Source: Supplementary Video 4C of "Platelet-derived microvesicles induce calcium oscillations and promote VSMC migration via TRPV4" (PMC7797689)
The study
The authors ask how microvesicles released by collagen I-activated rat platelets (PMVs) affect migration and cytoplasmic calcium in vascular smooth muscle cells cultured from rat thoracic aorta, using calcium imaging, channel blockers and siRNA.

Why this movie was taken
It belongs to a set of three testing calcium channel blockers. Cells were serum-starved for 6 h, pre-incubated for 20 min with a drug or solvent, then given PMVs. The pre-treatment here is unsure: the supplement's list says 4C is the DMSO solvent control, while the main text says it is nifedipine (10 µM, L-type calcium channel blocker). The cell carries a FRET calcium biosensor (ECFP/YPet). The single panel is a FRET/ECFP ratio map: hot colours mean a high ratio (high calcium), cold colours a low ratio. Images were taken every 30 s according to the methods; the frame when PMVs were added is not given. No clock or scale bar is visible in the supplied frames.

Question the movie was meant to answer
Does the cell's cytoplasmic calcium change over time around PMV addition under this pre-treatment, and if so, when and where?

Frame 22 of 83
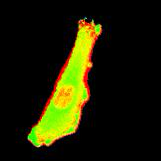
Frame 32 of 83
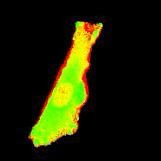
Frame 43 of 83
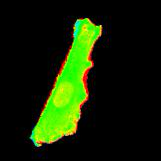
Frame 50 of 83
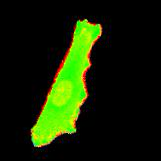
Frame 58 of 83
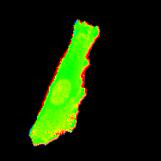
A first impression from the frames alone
High-ratio specks shift from the far end to the near end before the leading end of the large calcium rises reverses. Specks are prominent at the far end at frames 22-45, when that end leads the strong pulses (23, 26, 34, 42 according to the notes). They are weaker there afterwards. Near-end specks become conspicuous from about frame 52, and one corner reads high at frames 64 and 66, before the near end leads the large rise at 68-69. They are largely gone at frame 71 and return with the frame 75 pulse. The notes treated the specks as unreliable thin-edge ratios. Inference: they may partly mark local release or entry sites whose excitability moves between ends. Near-end specks were already present at frames 36-38, so the handover is incomplete.

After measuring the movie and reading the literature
Red edge specks: no shown calcium warning
In one muscle cell, red specks near the edge become fewer at one end and slightly commoner at the other before a large calcium pulse is strongest at that second end, but the link is not separable from slow drift and fails in another cell, so edge error or folds are the likelier cause.

The tests that would decide the cause cannot be run: no raw ECFP or YPet channel, thickness measure, insensitive sensor or fast imaging is available. What follows concerns one treated cell and five other movies.

After platelet microvesicles arrive, this nifedipine-treated cell (identity from Fig 4A) rises at frames 11-12 and then pulses. The far end is stronger in 7 of 7 pulses at frames 23-42, the ends are even in 5 at frames 49-65, and the near end is stronger in the single large pulse at frame 69. The reversal is seen, but once, clipped, and at 30 s per frame, so the starting site is unknown.

The speck handover is only partly there. In the inner band far-end specks drop from 4.5% to none and near-end specks go 1.1%, 0.2%, 1.7%. In the outer 2-8 pixels the far-end loss disappears (5.4%, 4.7%, 5.6%), though the near end rises.

Evidence for the first reader must be counted: the speckier end was stronger in 14 of 16 pulses, and 8 of 8 asymmetric ones, and in the outer margin the link holds among the nine late pulses (rho 0.37-0.82). Against it, inner-band specks predict little within the late era (rho -0.22 to 0.20), and the overall correlation of 0.65 falls to 0.04 with time removed and 0.10 with base ratio removed. The striking red corner of frames 64-66 has faded by frame 67, just before the rise.

The only other movie with strong pulses here, 5A, contradicts prediction: the bottom is speckier before 16 of 16 peaks but rises more in 2. Its dominant end changes between frames 44, 46 and 47. Two of two cells without large pulses, GSK219-treated 4B and DMEM-treated 2A, have abundant margin specks.

My reading, about 65%, is edge ratio error plus folds or thin protrusions. Edge-confined FRET ratio error is known (PMC8418531). The specks are not pure noise, since residuals persist (0.37-0.47 v about 0.15), and my motion-between-filters idea was not supported. A real regional calcium gradient, or local entry domains, remains possible.

The paper averages over the cell body; Figs 2-5, S4, S9 and the supplement text show no speck or end analysis. Multiple initiation sites in cultured aortic muscle are known (PMC3567057). What is left is an unexplained one-cell coincidence of low interest.

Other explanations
1. Local calcium entry/release domains that move between ends: about 12% (raised). For: 14 of 16 and 8 of 8 sign matches, outer-margin late-era correlation, persistent residuals, punctate TRPV4 in other fixed cells (Fig 4H). Against: 5A 2 of 16, inner band no within-era late link, corner back to 0.04 red at f67, specks in blocked and DMEM cells. Needed test not possible: subsecond TIRF and insensitive sensor.
2. A genuine, smooth regional calcium gradient (ends differ slowly) carries both specks and pulse size, specks being its brightest pixels: about 18%, and it overlaps with the best explanation. For: base-ratio asymmetry predicts dominance better than specks (rho 0.86 v 0.65). Against: far-end specks remain in excess at matched ratio. Whatever makes specks, the f69 reversal may simply be a change of dominant site, as in 5A at f44, 46, 47; mechanism untested.
3. Movement between sequential filter exposures: about 5% as main cause (lowered). For: filter changer, nub at f64-66. Against: no positive motion-speck correlation.
4. Compression alone: under 5%; it adds dark pixels but cannot explain change of end.

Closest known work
PMC8418531 (opened), nearest: weak signal at thin cell edges gives artefactual FRET ratios, shown with an inert sensor. Same: edge-confined ratio error. Differs: other sensors, no specks changing ends. PMC3567057 (opened): cultured rat aortic muscle cells with wave initiation sites, several independent ones in some cells; store-depletion waves after endothelin, usually near the nucleus. PMC7797689 (source, opened): whole-cell oscillations. PMC3974850 and PMC8429465 (abstracts only): membrane sparklets by TIRF in bladder muscle, and membrane-tethered FRET calcium sensors. Left as new: only an unexplained coincidence in one cell of speck side and pulse side.

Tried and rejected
Pure random noise: rejected. Duplicate frames: none. Speck count as a mere function of local ratio: not sufficient, far loss remains at matched ratio in the inner band. Edge motion as the main cause: not supported. Raw correlation as proof of prediction: rejected in the inner band because it vanishes with time or base ratio removed; not fully rejected in the outer margin, where late-era rho is 0.37-0.82 with n=9, not corrected for trend or for 14 definitions tried. Automated peaks in other movies: rho 0.61 main (17 peaks), 0.83 in 4B (6 tiny), 0.49 in 5A (p 0.057, positive although the end itself is predicted wrongly), -0.13 in 2A, 0.40 in 4A and -0.40 in 2B (4 each). Hue ratio is nonlinear and clipped.

